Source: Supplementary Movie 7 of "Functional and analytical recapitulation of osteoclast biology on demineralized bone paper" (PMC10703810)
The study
The authors culture mouse osteoblasts on demineralized bone paper (DBP), a 20 µm slice of bovine compact bone with its mineral removed, add mouse bone marrow monocytes, and stimulate the coculture with vitamin D3 and prostaglandin E2 (VD3/PGE2) so that the monocytes form multinucleated osteoclasts. They follow the cells live by fluorescence.

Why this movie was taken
It is a zoomed view of the coculture on DBP after VD3/PGE2 was withdrawn. Green is eGFP, carried by the monocytes and the osteoclasts formed from them; blue is a live-cell DAPI nuclear stain. Blue nuclei without green may belong to osteoblasts; the osteoblasts in these cocultures are usually DsRed, but no red cell signal is evident in the two frames supplied. Single panel; coloured arrows were added by the authors, without a stated key. The printed clock (hh:mm) runs from 00:00 to 11:00; its zero relative to withdrawal and the frame interval are not stated. Inverted fluorescence microscope, 10× objective. Scale bar 50 µm.

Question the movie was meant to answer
What do osteoclasts on DBP do, in shape, position and nuclei, after the stimulus is removed?

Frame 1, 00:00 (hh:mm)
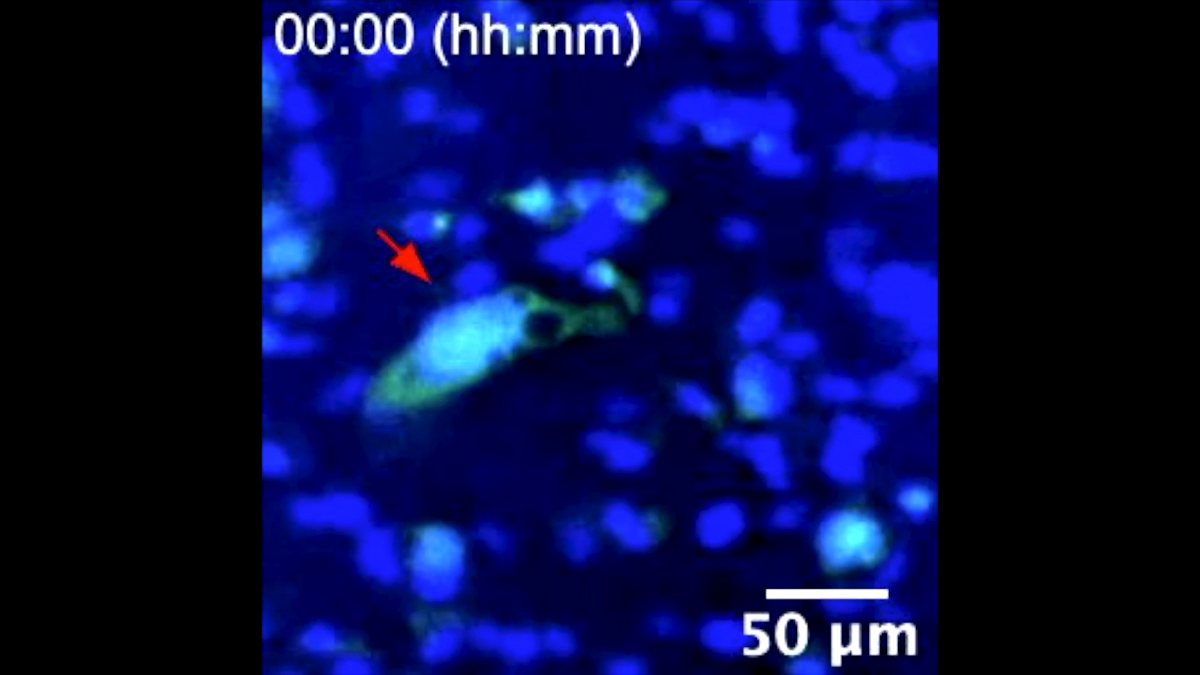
Osteoclasts arise here from a conversation between two cell types. In bone-marrow cocultures generally, vitamin D3 and PGE2 make osteoblasts display more RANKL and secrete less of its decoy, osteoprotegerin; RANKL, with M-CSF, then drives monocytes to fuse into multinucleated cells that can resorb bone. DBP offers them collagen matrix without mineral. Because RANKL also sustains mature osteoclasts, withdrawing the stimulus tests whether the cell persists, moves, dies or divides into smaller cells.

At the start, one large eGFP-positive cell, marked by the arrow, is still intact and strongly polarised, roughly 110 µm long. Its DNA signal fills a packed mass about 45 µm long in the cell body, far larger than the neighbouring nuclei, which supports multinucleation by fusion, although individual nuclei cannot be counted. Nucleus-poor cytoplasm extends from both ends, and the thinner extension surrounds a round eGFP-free space, perhaps a vacuole or a gap between two strands. That arm may be a trailing tail or an exploratory protrusion; one frame cannot say which. A small eGFP-positive cell reaches close to its tip, but contact or fusion is unproven. Other small eGFP-positive cells are probably unfused monocytes or small osteoclasts, among many eGFP-negative nuclei that probably belong to osteoblasts.

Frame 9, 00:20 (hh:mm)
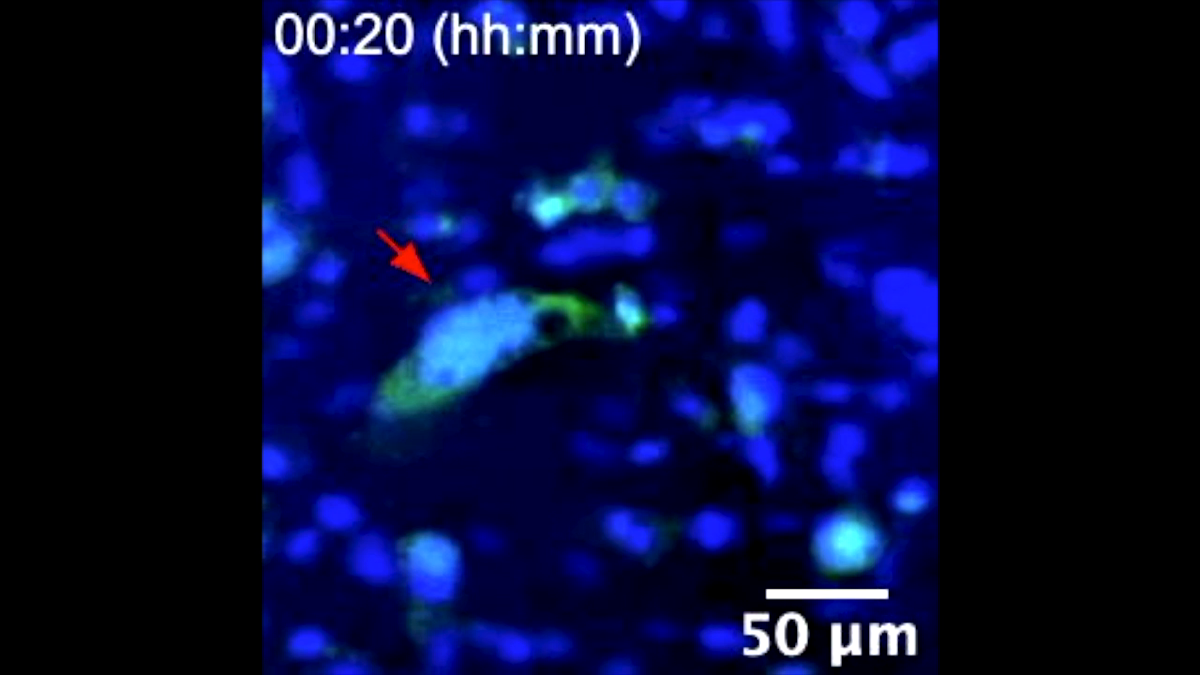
A small eGFP-positive cell, probably a monocyte, has crawled up to the osteoclast's thin arm. Its nucleus has travelled about 20 µm in 20 minutes, roughly 1 µm/min, into the place its slender process already occupied, as expected when a migrating cell extends a process and then pulls its body after it. It now abuts or overlaps the arm tip. Its nucleus remains separate and compact, so this could be early contact before fusion or a chance encounter; cytoplasmic mixing is not shown.

The osteoclast itself survives without blebbing or nuclear fragmentation, and its packed nuclei stay in the cell body. Its broad end draws in by only about 5 µm, while the eGFP-free space shrinks slightly beneath a brighter strand of cytoplasm. Probably the arm is contracting or cytoplasm is redistributing, though the brightness partly reflects a field-wide contrast change. Nearby, the clustered eGFP-positive cells rearrange, showing that the monocyte lineage remains motile.

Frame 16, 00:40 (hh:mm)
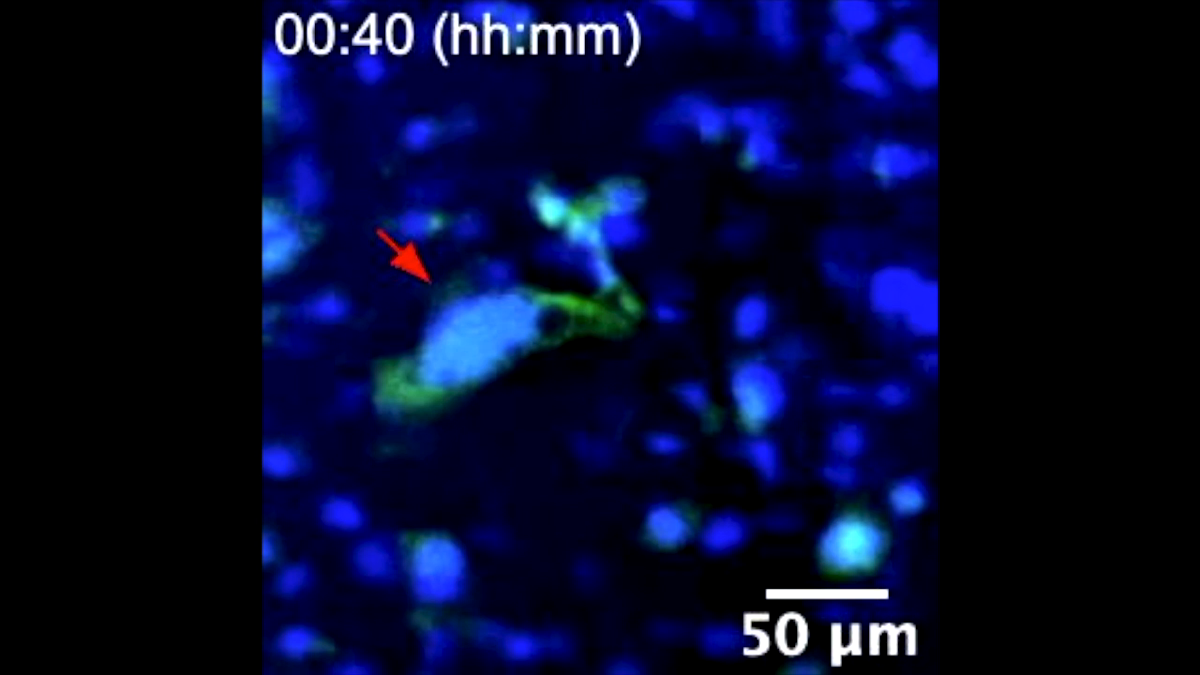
The contact at the osteoclast's arm has not delivered a nucleus to its packed nuclear mass, which remains similar in size and position. The compact nucleus that sat at the arm tip is gone from there; a narrow DNA-positive strand now runs about 25 µm from the neighbouring monocyte cluster to the tip. Probably the small cell is squeezing back toward the cluster, its nucleus stretched and its tail still attached, but a cluster cell reaching down would look similar. eGFP now appears continuous to the tip, which fits arm extension, overlap or cytoplasmic joining; fusion remains unproven.

At its other end, the osteoclast changes from a taper to a broad, blunt edge, probably by spreading a lamella through actin remodelling. It is reshaping without net travel, still intact with no sign of fragmentation. Elsewhere, another small eGFP-positive cell shifts its nucleus about 15 µm into its own process and rounds up, repeating the process-first, body-second pattern.

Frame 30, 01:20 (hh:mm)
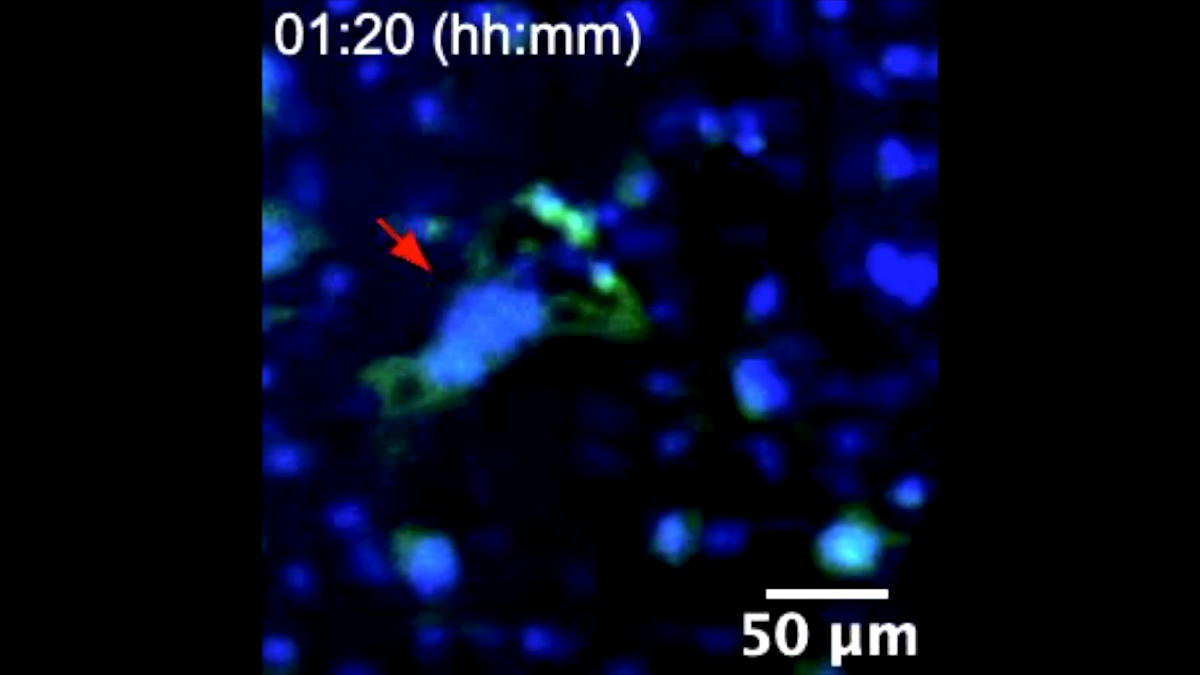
The osteoclast is now protruding on several sides at once, becoming less bipolar while its packed nuclei stay nearly in place. Its arm fans into a triangular sheet with eGFP-free gaps, its blunt opposite end becomes forked around another gap, and a faint veil of cytoplasm rises from the flank toward the monocyte cluster, although a cluster cell could supply part of it. Most of this appears in the last 20 minutes. Competing actin-driven lamellae would fit, probably pulling the cytoplasm thin between them; such exploration need not produce net travel.

The stretched DNA strand has resolved into one compact, eGFP-bright cell. It first stood clear of the arm, then barely moved while the arm widened to meet it. That favours a small cell that squeezed off the tip and rounded up, and means the earlier eGFP continuity was probably overlap rather than fusion. Renewed contact still shows no nuclear transfer. The osteoclast remains intact, without fragmentation or fission.

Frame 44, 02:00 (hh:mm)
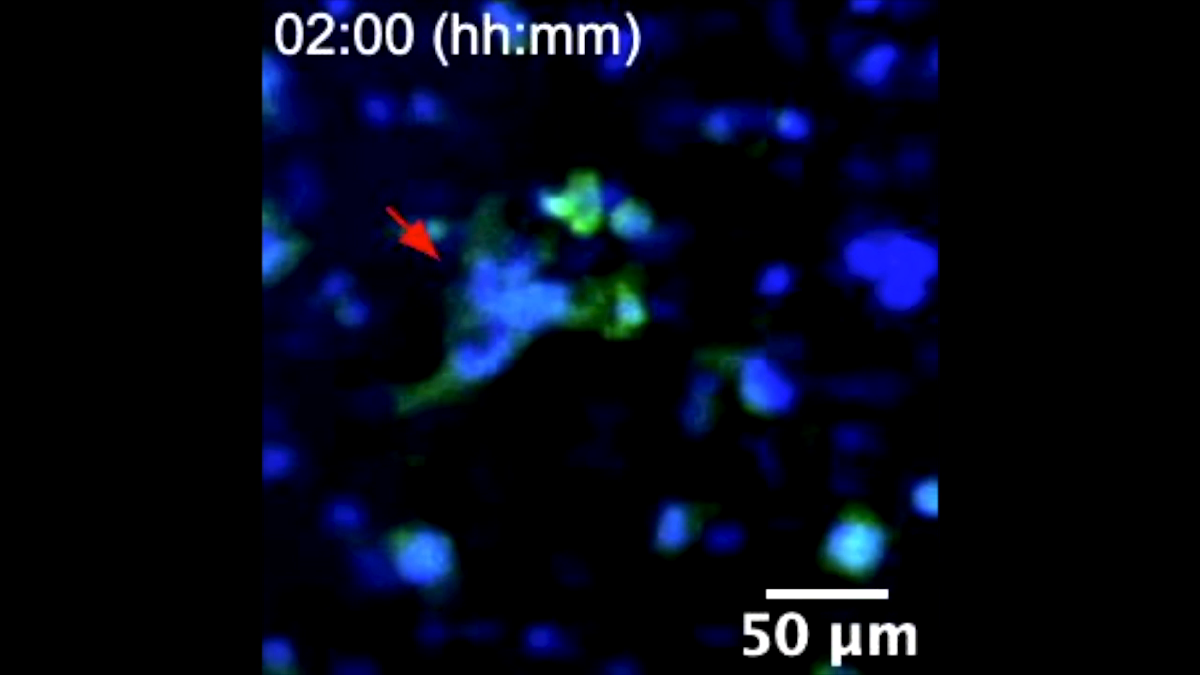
The osteoclast now starts to rearrange its interior. Its packed nuclei loosen from one oval into a lobed, branched mass: one lobe lags toward the narrowing end, the rest spreads toward the flank and arm. Linked nuclei are probably being pulled along by microtubules and actomyosin as the cell repolarises. This might precede fission, but the DNA and cytoplasm remain connected.

The forked end retracts about 15 µm by 01:40 and thins into a tail-like taper. Meanwhile the flank veil becomes a broad sheet continuous with the body, so it is most likely the osteoclast's own lamella. The nuclear mass as a whole shifts only about 13 µm toward the flank and arm.

After 01:40 the arm's fan contracts, and the small cell's nucleus moves about 20 µm into its tip. It stays separate from the main mass, so overlap, engulfment or early fusion all remain possible. Farther away, a large eGFP-negative nucleus joins a nuclear cluster; this shows aggregation, not fusion.

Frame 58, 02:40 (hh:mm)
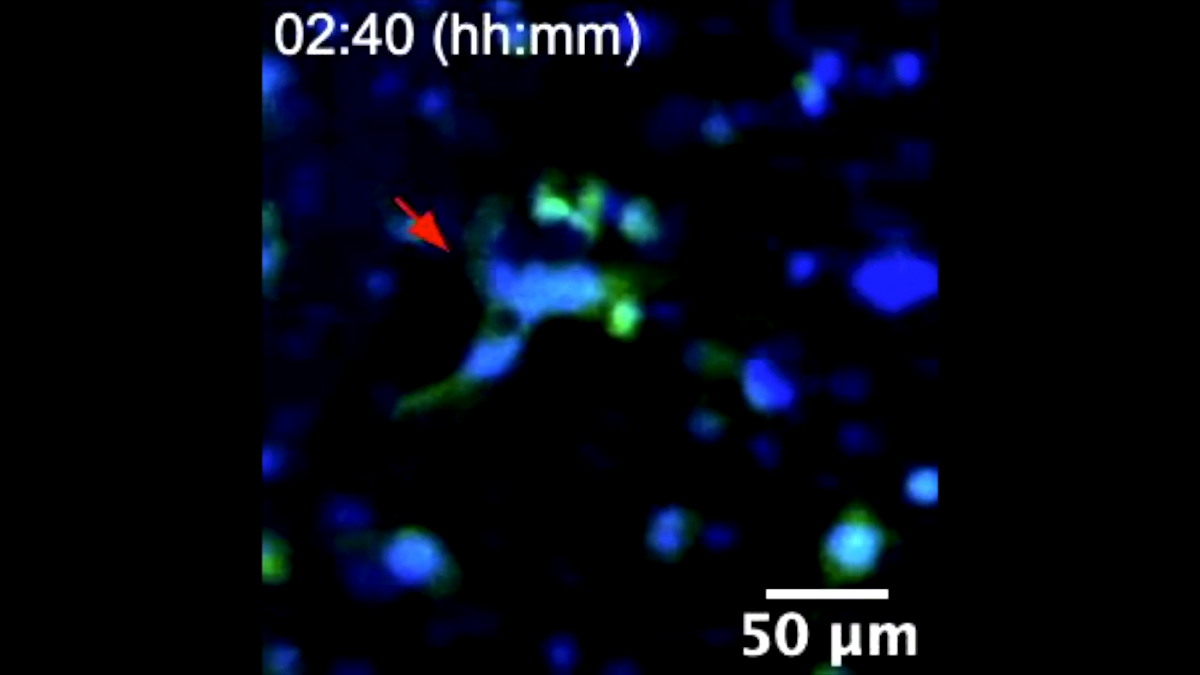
The osteoclast is now sorting its nuclei into two groups, the clearest step yet toward possible fission. The lobe that lagged on the tail side barely moves and becomes a discrete mass about 25 µm long. The larger group gathers into a bar about 50 µm long, its front advancing roughly 15 µm into the arm. Separation starts by 02:20, and by 02:40 thin strands around an eGFP-free hole bridge the two groups.

The tail tip stays put, so adhesions there probably hold one nuclear group while the arm's traction pulls the other away. In other work, osteoclasts split into smaller, viable cells called osteomorphs. Here the bridge persists, so transient stretching around a vacuole or gap remains possible.

The flank sheet shrinks to a faint strip, suggesting the arm is becoming the dominant front. The small cell at the arm rounds up compactly beside it, its nucleus still separate, which weakens the case for fusion.

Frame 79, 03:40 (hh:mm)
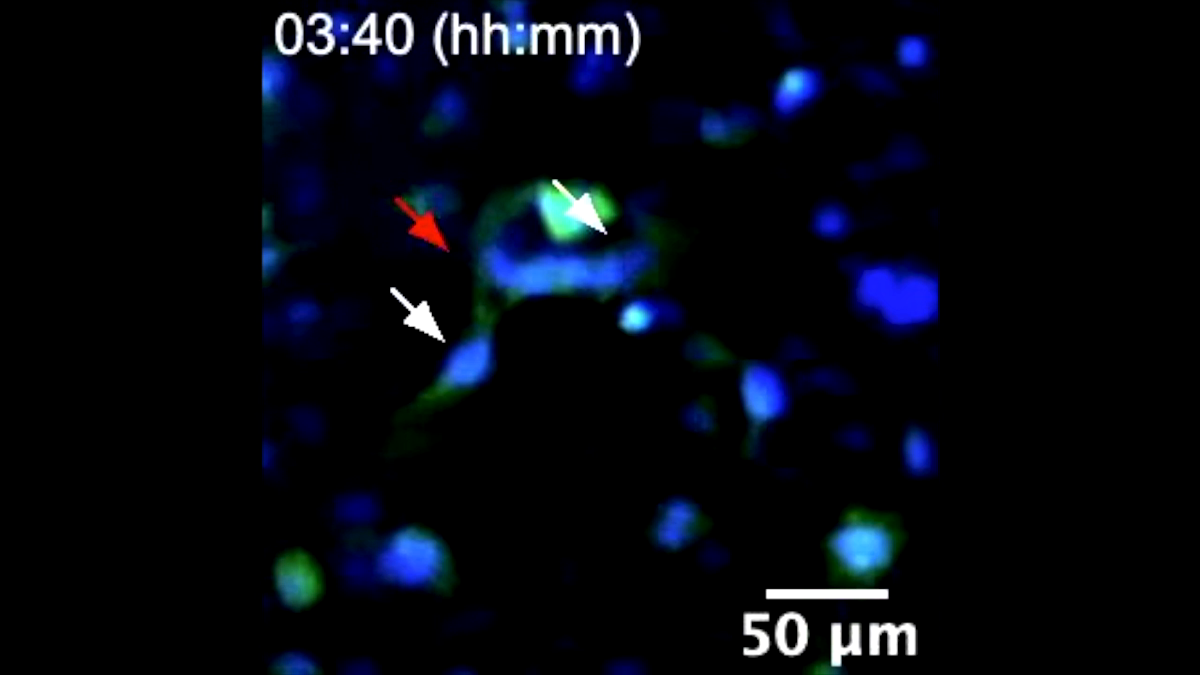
The osteoclast is now stretching toward fission, with its two nuclear groups pulling apart on a thinning cytoplasmic bridge. The two strands around the hole persist, shrinking, through 03:20; by 03:40 they have nearly closed into one eGFP-positive strand across a DNA-poor gap of about 20 µm. The smaller group has moved about 10 µm tailward and become a compact oval, while the tail tip extends a faint spread of cytoplasm. That suggests it now generates its own traction rather than serving only as an anchor. The larger group lengthens from about 50 to 70 µm along the arm, probably drawn out by actomyosin and microtubules. Severing is not visible, so these are not yet two cells.

The flank is not a spent front, as I suggested: its strip grows into an arc reaching the monocyte cluster. There, two eGFP-bright cells close into one mass with a third pressed against it; packing and fusion look alike here. The small cell at the arm separates, its eGFP fading around a bright, compact nucleus. It may be dying, though focus could contribute; fusion looks unlikely.

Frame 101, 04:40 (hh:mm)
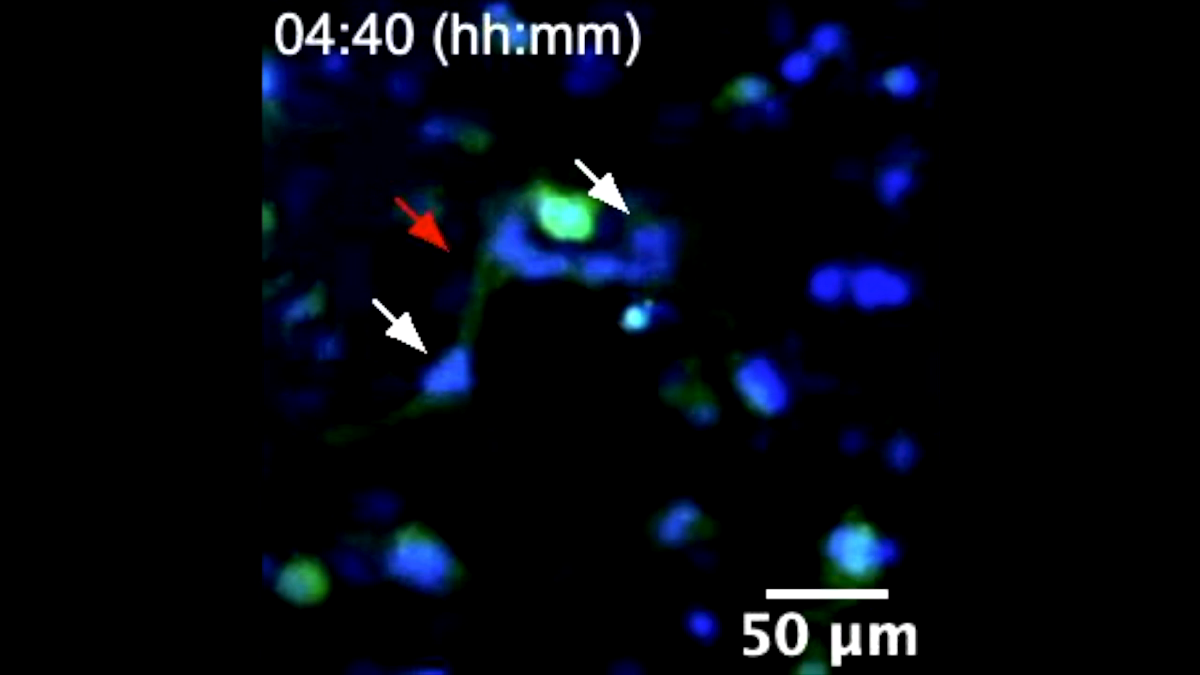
The osteoclast is stretching its bridge toward failure, with both ends behaving more like separate migrating cells. The smaller nuclear group moves another 10 µm tailward while the larger shifts a few micrometres the opposite way, so the DNA-poor gap widens from about 20 to about 35 µm. A thin eGFP-positive strand still spans it, so fission is incomplete. The tail's faint spread withdraws by 04:00, then returns by 04:40 as a thin process about 30 µm long, with a fainter patch beyond its tip. That renewal supports the smaller group having its own protrusive front, probably pulling against adhesions at the far end.

The larger group is also redistributing: nuclei gather at the arm end and beside the bridge, leaving a thinner middle. This could foreshadow a second split, or just nuclei bending around the neighbouring eGFP-bright mass, which takes in the third monocyte-lineage cell by 04:00.

The compact small cell below the arm stays put and gains a tiny satellite body, strengthening the case for death. The eGFP-negative nuclear cluster separates into two masses, which fits reversible aggregation.

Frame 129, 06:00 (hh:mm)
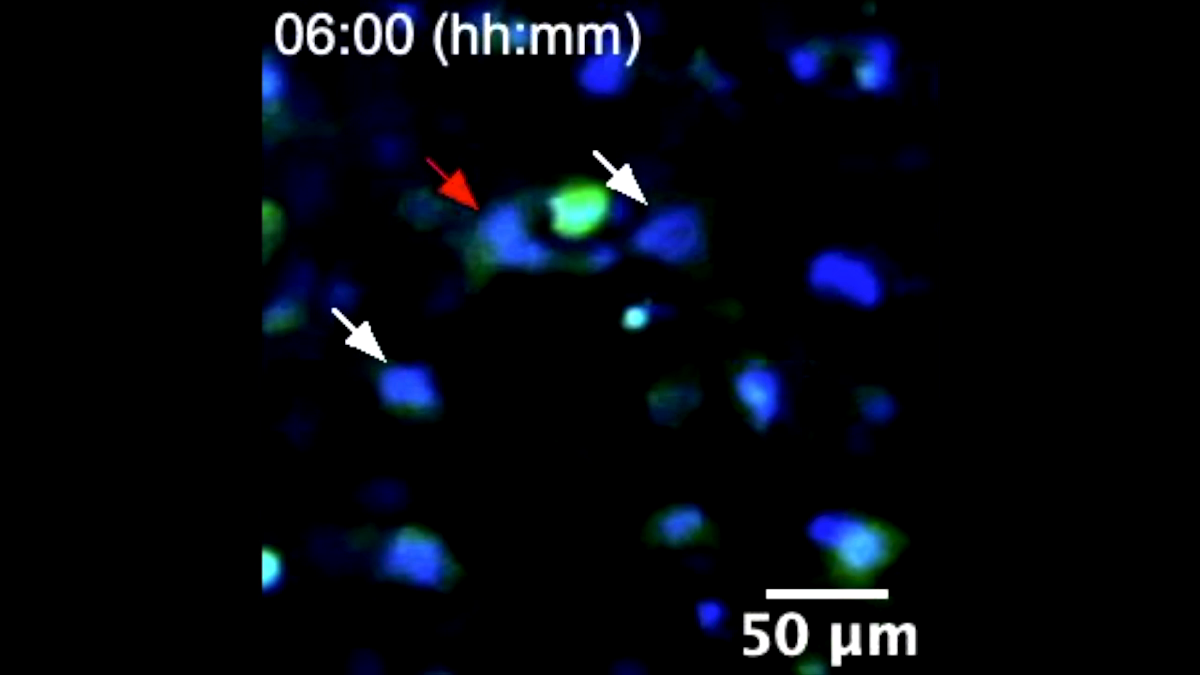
The osteoclast has very probably completed its first fission, as its cytoplasmic bridge thins to a thread by 05:20, breaks into faint specks at 05:40 and is gone from view by 06:00. A strand below detection could remain. The smaller nuclear group ends about 18 µm farther tailward, a little over half of that before 05:20; its long process gives way to short veils, then a compact outline. Probably traction drew out the bridge until it failed, and both sides then retracted their remnants. The released cell keeps an intact nuclear mass with an eGFP rim, favouring a viable daughter over an apoptotic fragment, though its long-term survival is untested.

The larger portion now repeats the process. Its arm-end nuclei condense into a discrete mass that shifts about 10 µm away, and the thin middle of its nuclear bar resolves by 05:20–05:40 into one small DNA-positive body on an eGFP strip. That body is probably one of the osteoclast's own nuclei, left between the two masses. This supports the second split I suggested, but separation is unproven. The eGFP-bright mass in the hollow between them elongates and rounds again, so it still contains motile cells.

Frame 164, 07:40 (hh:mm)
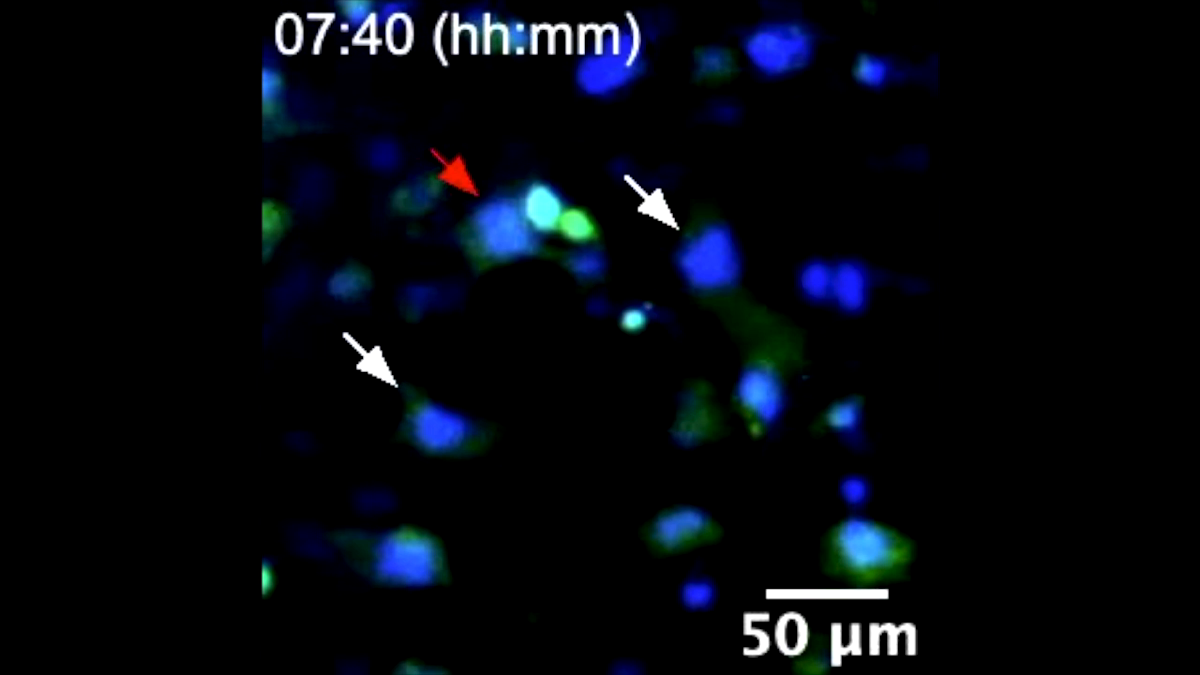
The osteoclast has very probably completed a second fission: one large cell has become three nucleated pieces. By 06:20 no bridge is detectable to the arm-end mass, which then travels steadily to about 20 µm from its 06:00 position, widening the DNA-poor gap from about 12 to about 35 µm. A faint eGFP sheet spreads ahead of it, probably its own lamella pulling it forward, although the eGFP-positive cell at the sheet's far side may contribute.

At 06:20 a thin fibre reappears on the first daughter, lined up with a spur on the parent; only specks remain at 06:40. A trace of the first bridge therefore probably outlasted 06:00, below detection. That daughter also moves about 21 µm, mostly after 06:40, in a new direction with cytoplasm at both ends. Independent steering and intact nuclei favour viable, osteomorph-like daughters over apoptotic debris. The parent remnant keeps a compact nuclear mass, with the small body from the old nuclear bar still on a faint eGFP strand.

The eGFP-bright mass beside it resolves by 07:20 into a DNA-bright body and a DNA-poor one. Because several cells packed together to make it, they may simply be separating; apoptotic condensation is the alternative.

